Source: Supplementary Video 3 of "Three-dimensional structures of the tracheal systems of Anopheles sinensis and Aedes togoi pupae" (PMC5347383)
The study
The authors compare the air-tube (tracheal) systems of the pupae of two mosquito species, using synchrotron X-ray micro-tomography, electron microscopy and high-speed filming. Pupae live in water but breathe air. Head and thorax are fused into a cephalothorax, which bears two respiratory trumpets on its dorsal surface; these connect to dorsal longitudinal tracheal trunks.

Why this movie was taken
It belongs to the study of breathing behaviour in living pupae. It shows an Ae. togoi pupa; no genetic marker, dye or drug treatment is mentioned. It is a single greyscale panel with the pupa dark against a bright round field. According to the methods, pupae were viewed under a stereo microscope (1.6x objective) and recorded with a high-speed CMOS camera at 125 frames per second; it is unsure whether the file keeps that rate, as many frames are repeats. Camera text along the top is too small to read. No structure is labelled and there is no visible scale bar.

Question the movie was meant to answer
What, if anything, do the dorsal longitudinal tracheal trunks do over time in a living pupa?

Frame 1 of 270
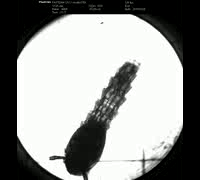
This *Ae. togoi* pupa is an aquatic animal that breathes air while it rebuilds itself into an adult. Its two trumpets, projecting from either side of the fused head and thorax, normally pierce the water surface and lead air into the paired dorsal longitudinal trunks, whose branches carry gas to the tissues. Spiral cuticular thickenings (taenidia) often hold insect tracheae open, so oxygen can arrive by diffusion alone. The study's own X-ray sections of this species, however, show the abdominal trunks as a pair of flattened ribbons flanking the gut, several times wider than thick, so they may not behave as stiff round pipes. Flat tubes could be squeezed by body muscles or hemolymph pressure. The movie asks whether these trunks stay passive or move rhythmically. The dorsal vessel, or heart, runs along the midline close to the trunks, so its beat could tug on them.

The pupa now holds its abdomen straight out behind the cephalothorax, rather than curled beneath it as in the usual resting posture. The cephalothorax, packed with developing adult tissues, blocks the transmitted light and hides its tracheae. The thinner abdomen lets light through between dark lengthwise strands in its front segments. Some of these are probably air-filled trunks, which refract light away at their walls, but gut, muscle or heart could contribute. One still frame cannot show whether anything is pulsing.

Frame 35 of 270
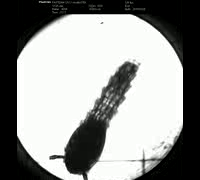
The pupa first lies still, then from about a third of the way into this interval starts a very slow shift that grows stepwise to its end. The whole animal slides tailward and toward the side of its fully visible trumpet, by well under one hundredth of its body length. The abdomen moves sideways somewhat more than the cephalothorax, and the tail tip moves too, though least along the body axis. Both edges of the abdomen shift together and its width stays constant to within about 1.5 percent, so the segments are carried sideways rather than drawn in. Such a small creep fits passive settling in the water, with a slight roll, as well as weak abdominal muscle tone; the movie does not separate them.

The lengthwise strands keep their arrangement, move as far as the body wall does, and show no clear cycle of narrowing and refilling. Some light gaps between them change at the end, but this cannot be read as tracheal pumping, because the whole body moved with them and a slight roll would overlap the strands differently without changing any tube. So far the trunks, if these strands include them, look steady. A slow pulse, or one too small to resolve here, remains possible.

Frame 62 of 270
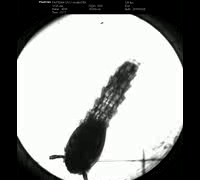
The pupa does not spring back from its earlier shift but keeps creeping the same way. The abdomen slides a further third of one percent of body length toward the side of the fully visible trumpet, the cephalothorax follows by less and edges slightly tailward, and the tail tip barely moves. A slow one-way creep without recoil is not what a brief twitch would give. Passive settling in the water is a simple explanation, but weak sustained tone in the abdominal muscles could also do it.

The lengthwise strands in the front abdomen keep their order and spacing and travel with the body wall, whose width does not change measurably. A few light gaps change slightly in shape and sharpness, without a repeated narrowing and reopening; a tiny tilt of the body or video compression could explain this as well as tissue movement. If these strands include the dorsal trunks, the trunks show no visible collapse or pumping here. This does not rule out small pulses, and no heartbeat can be singled out either.

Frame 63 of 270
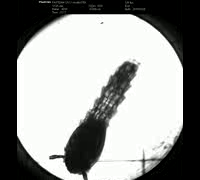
The pupa takes one tiny step in this single frame: the abdomen and tail move about a thousandth of the body length further toward the side of the fully visible trumpet, and the cephalothorax moves less. This continues the slow creep of the preceding frames, so it looks like one small instalment of the same settling or muscle tone. The change is real motion rather than flicker alone, because far more of the body outline and strand pattern changes than in neighbouring frames and it all shifts the same way.

The lengthwise strands go along with the body wall and keep their order and spacing, so the step is not a trunk narrowing or a heartbeat. A single step is a weak test of pumping: if neighbouring frames are about 8 milliseconds apart, even a trunk pulsing once or twice a second would barely change between them. The step therefore rules out only an abrupt collapse or a body twitch at this instant.

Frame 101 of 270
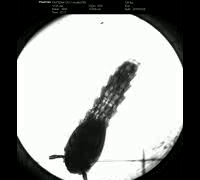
The pupa keeps its abdomen extended and comes almost to rest. The tailward part of its earlier shift stops, while a slow sideways creep toward the fully visible trumpet continues at a falling pace, adding only about a quarter of one percent of body length. A one-way movement that dies away fits passive settling, although slowly changing muscle tone would look the same.

With so little body movement, the strands can be compared more fairly than during the earlier shift. They keep their order and spacing, and while a few light gaps in the front abdomen sharpen or look more beaded, they do not close and reopen together along any one strand. If the dorsal trunks are among them, they show no visible squeezing, and gas could be moving by diffusion.

The test is still limited: at 125 frames per second this interval lasts only about 0.3 seconds, and the true frame spacing is uncertain. In adult mosquitoes of another genus the heart beats about twice a second (PMC9315499), so a pulse at that pace could not complete a cycle here at the stated rate.

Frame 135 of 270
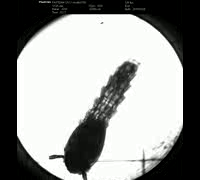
The pupa stays at rest with its abdomen extended, and nothing visibly changes in its posture: the trumpets, cephalothorax and tail tip keep their places, and the abdominal outline neither narrows nor swells. The body wall is therefore not making any visible pumping stroke that would squeeze the air system through the hemolymph.

The lengthwise strands in the front abdomen also keep their order and spacing. A few light gaps brighten or dim slightly, but no more than the flicker between neighbouring frames, so they show neither a trunk narrowing nor a heartbeat. If the dorsal trunks are among these strands, they remain open, and gas could be moving through them by diffusion without visible ventilation.

Since the posture settled, this quiet stretch has lasted roughly 0.6 seconds at most, if the stated recording rate holds. That weakens the case for fast, large pulsing, but slow or small pulses remain possible.

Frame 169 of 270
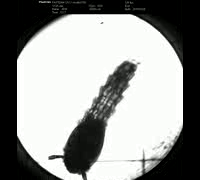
The pupa breaks its rest with a small sideways movement. It stays still for most of the interval, then over the last seven or so frames its body shifts in several growing steps toward the side of the fully visible trumpet. The middle abdomen moves most, by about one percent of body length, the tail tip less and the cephalothorax about half as much or less, so the animal bows slightly to that side as well as shifting. The stepwise, uneven movement was probably a weak pull by the abdominal muscles, but the movie reports no muscle activity and a push from the water is possible.

The lengthwise strands travel with the abdomen and keep their order, and the abdomen keeps its width. Some light gaps lengthen into streaks only when the body moves, which a slight roll or stretch would produce without any tube changing diameter. In the long rest before this move, once the slow body drift is followed, the strand pattern changes gradually, with no rhythm standing out; a regular pulse that moved a strand's edges by about one percent of the abdomen's width, three or more times in that rest, should have shown. Smaller, slower or hidden pulses would not. If the dorsal trunks are among the strands, they are carried along passively here without visible collapse or rhythmic ventilation.

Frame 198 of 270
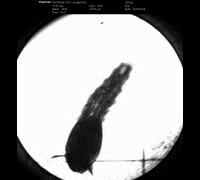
The pupa abruptly leaves its resting pose. After staying still for nearly the whole interval, it turns and bends within the last five frames. The abdomen bows outward on the side of the fully visible trumpet, its notched segment edges smooth out there, and the tail tip shifts to that side and slightly headward. The cephalothorax looks narrower and both trumpets thinner, so the whole animal has probably rolled or tilted as well. Unequal contraction of the abdominal muscles would explain this, perhaps as part of a swimming flex, but one new pose shows no complete stroke. Repeated or missing frames leave its true speed uncertain.

Most light gaps between the abdominal strands disappear, leaving only a few near the cephalothorax. This is not evidence that the trunks collapsed: a rolled, bent abdomen puts more tissue in the light path, and blur hides narrow gaps. The trunks can no longer be compared with their earlier width, so ventilation remains unproven.

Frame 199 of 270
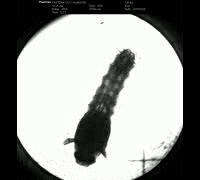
The pupa is now swimming or righting itself. In a single frame step its whole body shifts tailward by about a tenth of its length, and the bent abdomen straightens. Because head and tail travel together, the abdomen is not simply swinging around a fixed cephalothorax. Mosquito pupae generally swim by flexing and extending the abdomen against the water, so this is probably part of an extension stroke. Repeated or missing frames leave its speed uncertain.

The animal also tilts or rolls: the trumpets turn their broader faces into view, the front of the head becomes distinct, and the segment edges are notched again on both sides. Light gaps return beside the cephalothorax, and roughly paired light patches appear in the middle segments. This supports the view that their earlier loss came from body angle and blur, not collapsed trunks. The patches are probably thinner tissue between organs, and appearing along with the new pose, they are not evidence of a trunk filling or pulsing.

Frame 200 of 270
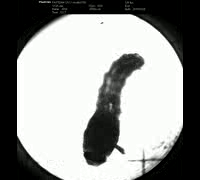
The pupa is still swimming: the rear abdomen, straight one frame ago, now curls sharply to one side, while its front half stays nearly straight. Bending, straightening and bending again over three frames favours active strokes by the abdominal muscles over passive drift, although the short sequence cannot define a full cycle and missing frames may hide steps between poses.

The pupa also moves sideways and rolls about its long axis. One trumpet disappears against the dark cephalothorax while the other stands out in longer profile, on the side the tail curls toward. The roll makes it unclear whether the abdomen is bending sideways or in its usual up-down swimming plane.

Beside the cephalothorax, the cluster of light gaps reduces to one main slit, and the paired middle patches become a streak mostly on one side. Rolling would stack left and right organs in the light path this way, so this is not evidence that a trunk emptied or collapsed. Ventilation cannot be judged during such a stroke.

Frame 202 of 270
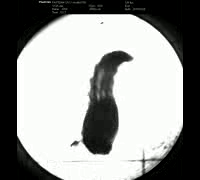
The pupa keeps swimming: its abdomen partly extends, then curls again one frame later, adding a second bend to the sequence and strengthening the case for repeated muscle-driven strokes. The body slips slightly headward as the abdomen extends, then farther tailward as it recurls. At the extended moment the tail tip looks pale and frayed, probably the thin tail paddles catching the light or blurred by a fast sweep; it turns dark and pointed on recurling.

The pupa also rolls. Both trumpets appear briefly, then only the one opposite the curl remains in clear view. Because trumpets are dorsal, this pose fits the usual bend toward the belly better than the previous curl did, though the roll is incomplete and sideways bending remains possible.

The front abdomen now shows longer, parallel light streaks between dark strands. They appear with the new orientation, so they do not show trunks filling or widening, and ventilation still cannot be judged.

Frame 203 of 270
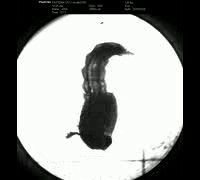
The pupa keeps its abdomen curled through this step, with no new stroke reversal, while the whole body moves tailward and the front abdomen swings away from the side the curl faces. A continuing pull by the abdominal muscles on that side probably holds the bend, with the body still gliding or being pushed by the stroke.

The pupa has also rolled closer to a side view. One trumpet stands out longer on the outer side of the curl, and the cephalothorax overhangs the abdomen on the inner side, as the ventral wing and leg cases would. This strengthens the case for a bend toward the belly. The thin spike at the tail is probably a paddle seen edge-on.

Segment borders and lengthwise strands are now sharper, probably from less motion blur or a better viewing angle. A dark strand on the trumpet side crosses several segments without an obvious break, a plausible place for a dorsal trunk, though one pose cannot identify it or show pulsing.

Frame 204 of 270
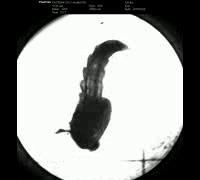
The pupa is beginning to loosen its curl: the rear abdomen opens into a wider arc, with the tail still pointing toward the presumed belly side. At the same time the head end swings toward the trumpet side while the middle abdomen swings the opposite way, so the whole animal turns as it unbends. Easing of the belly-side muscles, a pull by the back muscles, or both could open the bend, with water resistance turning the body; one step cannot separate these or show a finished recovery stroke.

Scalloped segment edges now stand out along the trumpet side. The back plates probably stretch apart in a tight curl and overlap again as it opens, though a slight roll, suggested by the thinner trumpet outline, could also expose them.

Dark strands still run through the front segments without an obvious break. If a dorsal trunk is among them, it bends with the body without visible collapse, but its width cannot be compared across poses.

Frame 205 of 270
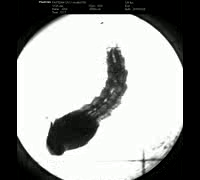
The pupa is still swimming: the tail curl has opened, and the abdomen now bends through its front and middle segments in the opposite apparent direction. The cephalothorax swings strongly toward its former trumpet side as the front abdomen swings the other way. Abdominal muscles probably drive this new stroke, with water resistance turning the body, but missing frames may hide the steps between poses.

The animal has also rolled, so the reversed bend need not mean a switch from belly-side to back-side muscles. The long trumpet profile is reduced to a short spike against the cephalothorax, and the tail end now looks broad. This fits a more face-on dorsal or ventral view, which makes some sideways bending or twisting likely.

A chain of light gaps follows the abdomen, and two dark strands flank a slit near the tail. These could be paired trunks or other organs between thinner tissue; their appearance with the roll shows neither filling nor pulsing.

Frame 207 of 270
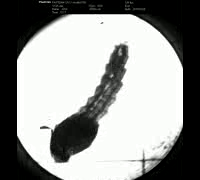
The pupa makes another swimming stroke: the bend that had started in the front and middle abdomen deepens into a curl reaching the tail, then opens one frame later into an almost straight abdomen. The cephalothorax moves tailward with the curl and headward as the abdomen extends. This coupling fits abdominal muscles pushing the body against the water, though net travel cannot be judged while frames may be missing.

The curl closes toward the side where a trumpet stands out, unlike the presumed belly-side bend a few frames ago. Because trumpets are dorsal, this suggests a sideways or backward component, but the cephalothorax looks foreshortened at the peak, so tilt and roll could also produce it.

A chain of light gaps fades partly in the curl and reappears along much the same path on extension. If the trunks border these gaps, they show no lasting collapse after bending, but the gaps follow the pose, so they give no evidence of ventilation.

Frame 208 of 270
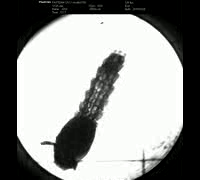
The pupa is finishing its extension stroke. The abdomen, almost straight a frame ago, lines up with the cephalothorax, and head and tail tip both move headward by less than a tenth of the body length. Because the whole animal travels the same way while no new bend forms, this looks like forward glide after the abdomen pushed on the water, though missing frames could hide part of the stroke.

The abdomen also looks shorter and the cephalothorax narrower, so the body has probably tilted and rolled; shortening by lengthwise muscles could add to this. The pale, broken fringe at the tail tip is probably the thin paddles.

The single main chain of light gaps becomes several lengthwise rows separated by dark strands in the front and middle segments. Trunks could be among these strands, beside gut, heart or muscle. The extra gaps appear as the body straightens and turns, so they probably reflect less overlap between organs, not trunks inflating.

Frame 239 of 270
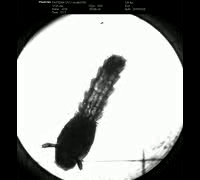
The pupa stops swimming and returns to rest. Within the first few frames the abdomen finishes its stroke: the pale paddle fringe disappears, and the tail end becomes rounded and dark, probably because the last segments tuck beneath the body and put more tissue in the light path. A slight roll brings the second trumpet into clear view, so both now flank the cephalothorax. The abdomen swings about one percent of body length toward the fully visible trumpet and back within about seven frames, and afterwards the whole body creeps about one percent further the same way back, slowing steadily. There is no long glide, so water drag and relaxing or balanced abdominal muscles seem to have ended the motion, leaving the body to settle.

The light gaps rearrange with this last turn, including a broad rounded patch in the middle segments, then keep nearly the same pattern while they ride with the creeping body. The dark strands beside them neither narrow nor refill in step, and the abdomen keeps its width. If they include the dorsal trunks, the tubes show no lasting collapse after hard bending and no visible burst of ventilation following exercise. The settled stretch is only about 0.2 seconds at the stated rate, so slower pulsing remains untested.

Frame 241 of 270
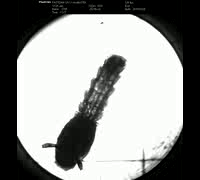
The pupa stays at rest after its swim: both trumpets, the cephalothorax and the tucked tail end keep their places, and the abdominal outline neither narrows nor swells, so the body wall makes no visible pumping stroke.

The front abdomen looks slightly different in the last frame. A dark crossband sharpens at the front edge of the rounded light patch, probably a segment border, and some gaps between the lengthwise strands become crisper or more broken. The strands keep their course, and the change comes in one step while the body is still. Fine detail also shifts in the still background, so refreshed video compression explains this better than a trunk narrowing or a heartbeat.

If the dorsal trunks are among these strands, they still look open and steady. Two frame steps, one of them essentially a repeat, are too short to test for a slow or small pulse.

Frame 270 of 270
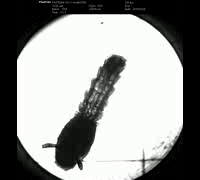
The pupa stays at rest to the end of the movie, with its trumpets, cephalothorax and tucked tail end in place to within about a thousandth of its length and its abdominal width unchanged. Its body-wall muscles therefore make no visible pumping stroke.

With the body this still, a trunk changing width should be easiest to see. Small light gaps in the front abdomen vary slightly in brightness and beading, but the strands beside them do not narrow and reopen in order. A travelling squeeze that moved a strand's edges by about one percent of the abdomen's width, three times in this interval, should have stood out and does not. If the dorsal trunks are among the strands, they hold their visible width and diffusion could be carrying the gas, although flat ribbon-shaped trunks could thin along the line of sight without looking narrower.

This interval lasts about 0.23 seconds at the stated rate, so it cannot exclude slow or small pulses. The study's legend says this movie exhibits peristaltic motions of the dorsal longitudinal trunks. Such motion may occur in this species and may be visible in the original recording, but in this small, compressed file the strands only shift and bend with the body, and no rhythm of their own can be made out.

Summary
The pupa breathes air through two trumpets that lead into paired dorsal tracheal trunks. In the study's X-ray sections of this species the abdominal trunks are flattened ribbons beside the gut, so they are not simply stiff round pipes. For most of the movie the pupa rested with its abdomen extended, creeping slowly by about one to two percent of its length in all. At the nominal 125 frames per second it drifted gradually from about frame 13, fastest near frame 35 (about 0.3 s), and bowed slightly sideways at frames 163–168 (1.3 s). From about frame 194 to just after frame 208 (1.5–1.7 s) it swam. The abdomen bent, straightened and curled repeatedly while the body rolled, most likely through abdominal muscle contractions pushing against water. After a small swing that ended near frame 215, it settled slowly until frame 270 (2.2 s), displaced and with its tail end apparently tucked. These times may be too short: two full curls only two frames apart would mean about 60 strokes per second, which seems too fast, so the file may skip camera frames. Dark lengthwise strands in the abdomen, probably including air-filled trunks, moved with the body wall. At rest, neither strands nor body wall showed rhythmic movement, and the abdomen kept its width to within about 1.5 percent.

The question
Partly, at best. In the resting stretches, frames 66–159 and 241–270, the strands that may include the dorsal trunks kept their order and spacing once the slow drift was followed. No rhythm stood out, although an artificial pulse moving a strand's edges by about one percent of the abdomen's width, over three cycles or more in the longer rest and three in the shorter, did. During swimming, frames 198–208, the strands bent with the abdomen, and open gaps were visible again afterwards; this shows no lasting collapse, but the pose changes prevent width measurements. The study's legend says the movie exhibits peristaltic motions of the trunks. I could not confirm that in this file. It does not disprove it either: the trunks are not identified, a flat trunk can thin along the line of sight, compression may erase fine change, the frame spacing is uncertain and the rests are short.

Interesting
First, flat ribbon-shaped trunks could be compressible, so the hard bends of swimming might themselves push air in and out, without a separate pump. The flat shape is clear in the sections, but that specimen may not have been in its living state; the pumping idea is a guess. Image trunk thickness in living pupae by fast X-ray imaging, at rest and just after swimming.

Second, after swimming and rolling, the pupa returns to nearly its original heading, with both trumpets flanking the cephalothorax (compare frames 1 and 270), and then settles without strokes. Mosquito pupae are buoyant (PMC13402102), so buoyancy, perhaps with surface tension at the trumpets, could right it passively. The return is clear; the cause is a guess. Compare live and freshly killed pupae after a controlled roll, from two views.

Third, the tail ends pale-fringed before swimming but rounded and dark afterwards. The last segments may stay flexed by muscle tone, ready for another stroke, though tilt could mimic this. Low to moderate confidence. Film from the side with muscle recordings, and test whether flexion predicts the next stroke.

